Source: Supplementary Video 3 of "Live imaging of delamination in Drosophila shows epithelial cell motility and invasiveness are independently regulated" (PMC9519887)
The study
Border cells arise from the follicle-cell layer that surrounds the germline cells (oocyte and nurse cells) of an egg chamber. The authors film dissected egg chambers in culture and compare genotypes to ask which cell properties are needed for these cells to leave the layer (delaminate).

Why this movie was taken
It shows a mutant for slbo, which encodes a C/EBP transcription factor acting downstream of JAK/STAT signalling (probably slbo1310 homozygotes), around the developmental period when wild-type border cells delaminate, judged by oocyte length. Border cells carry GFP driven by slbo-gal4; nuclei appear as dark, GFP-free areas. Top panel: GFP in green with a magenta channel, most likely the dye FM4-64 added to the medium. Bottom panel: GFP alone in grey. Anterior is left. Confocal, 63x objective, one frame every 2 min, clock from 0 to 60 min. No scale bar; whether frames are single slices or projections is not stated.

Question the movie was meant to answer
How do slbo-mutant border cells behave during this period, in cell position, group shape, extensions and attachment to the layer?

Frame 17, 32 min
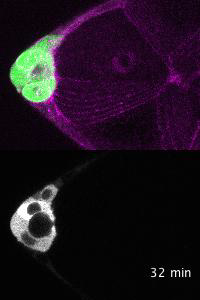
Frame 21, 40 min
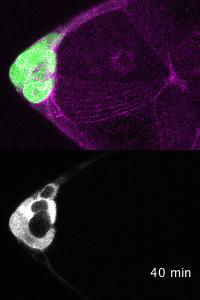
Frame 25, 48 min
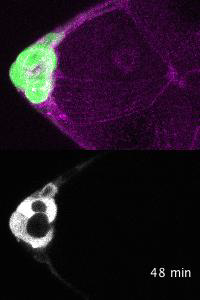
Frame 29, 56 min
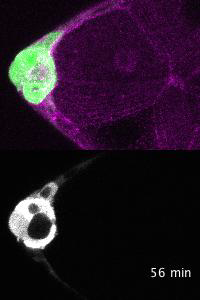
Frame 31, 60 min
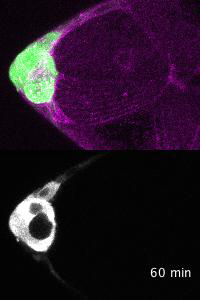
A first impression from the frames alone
Small GFP-positive spike or speck persists on the outward side of the group, not the nurse-cell side. Seen: a tiny labelled projection appears at this notch at about 42 min and can be found there in most frames to 60 min. It lasts longer than any of the blunt points facing the nurse cell. Earlier notes describe the notch but not this structure, and the conclusion that no extension lasts considered only the forward side. Known: wild-type border cells extend mainly inward between nurse cells. Inference: it could be a retraction fibre left as the flank cell rounds up, a basal filopodium on the basement membrane, or a sign that protrusive activity is mispolarised without slbo. A membrane fragment or the edge of a cell in another plane would look similar.

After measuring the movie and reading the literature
Small outward spike is probably a leftover edge
In one slbo-mutant fly egg chamber a labelled speck about a micron wide stays on the outer side of the border-cell group for about 12 to 20 minutes, but it lies where the group's surface had been earlier, so it is more likely cell material left behind or the edge of a neighbouring cell than a new outward extension.

The first reader saw a small GFP-positive spike on the outer side of a slbo-mutant border-cell group. It is there: found in 10 of 11 frames from 21 to 31, securely in 7 of 7 from 25 to 31. At frame 28 it is a bead of 219 grey levels, above the background outside (12-19) and the gap inside (49-87), joined to the group by a dimmer neck. Drift, repeated frames and the slow GFP rise do not explain it. It is one speck in one chamber.

What it means cannot be settled here: there is no z-stack, membrane reporter or basement-membrane marker. One test was possible. If a cell were reaching outward, the speck should pass the surface held earlier. Against the outline of frames 14-19 it does not: 11 of 11 pixels lie inside, and frame by frame only 0-2 pixels lie outside. The same test does see outward movement of 0.9-2.1 px along the upper-left edge. The test has a weak side. In frames 21-24 the outline dipped inward, and only 3 of 11 pixels lie inside it; the labelled edge then returned outward about 2 px.

Two ordinary readings fit about equally well. The flank cell's edge recedes at the neighbouring row, so a corner or retraction fibre may have been left at the surface. Or the edge of a neighbouring stretched follicle cell, or another cell, came into the slice: the lower-left nucleus fades just before, sections are 2.5 micron apart, a GFP haze spans the gap to the stretched cell, and Fig S2C shows such a cell tapering under the flank of another slbo cluster. I put the remnant slightly ahead, at 45% to 40%, because the bead is much brighter than the haze. An active basal protrusion is about 10%.

Controls are thin. None of five other movies was found to show the same bead, but none is a second untreated slbo chamber, and automated counts there were contaminated by neighbouring cells. Wild-type clusters trail thin threads as they leave the anterior follicle cells, on a different surface.

The source paper scores only front extensions and reports none in slbo mutants. Its slice figure, probably of this chamber, stops at 28 min, and no text or viewed slbo figure describes a basal spike. Searches covered titles and abstracts only. The finding leaves the paper's claim about front extensions untouched.

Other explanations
1. Edge of a neighbouring stretched follicle cell, or corner of another cell entering the slice, about 40%. For: the lower-left nucleus fades from the slice in frames 17-22, so cells or focus moved axially; GFP haze spans the gap to the stretched cell (0.07-0.11 of median from frame 22, against 0.04-0.06 in nearly all frames before 20); Fig S2C (another slbo genotype) shows a dim stretched cell tapering up under the flank at the same kind of place, and Fig 2C3, probably this chamber by eye, shows a membrane-bounded GFP-poor profile there. It also explains the dip and return. Against: the bead is much brighter than the haze.
2. Active basal protrusion or mispolarised activity, about 10%. For: about 2 px outward return after frames 22-24, 1-6 px per frame outside that outline. Against: 0-2 px per frame outside the frame 14-19 outline; no lengthening or extend-retract cycle in frames 25-31.
3. Detached fragment, about 4%: bright head, but a GFP neck joins it to the body in frame 28.
4. Noise or display artefact, about 1%: 7 of 7 late frames at one site.

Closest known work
Nearest opened: PMC9519887, the source of the movie; same cells, scores front extensions and motility, not the basal side. PMC6718686 Misshapen (passages read): control clusters retract at the back; loss gives several protrusions and failed detachment; different gene, and only protrusions over 4 micron counted, larger than this speck. PMC10335704 basement-membrane constriction (passages read): basement-membrane stiffness and follicle-cell basal tension; no remnant in the passages read. Not opened: PMC5382290, PMC8547955 (search listing only); PMC8900984 could not be read. Left as new: a single unexplained speck on the basal side of one slbo cluster. Retraction fibres at rounding cells are general knowledge.

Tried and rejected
Cross-movie spur counts: contaminated by neighbouring cells. Tophat at the notch before frame 25: confounded by thin cytoplasm beside a nucleus. Convex-hull gap: jumps when the mask opens at nuclei. Pixels 'gained' at 0.3 in a check: the former dark nucleus filling in. Brightness comparison between panels: scaling differs and the upper panel is not stated to be a projection. The earlier idea that the outer contour stays fixed was weakened: it dips in frames 22-24.

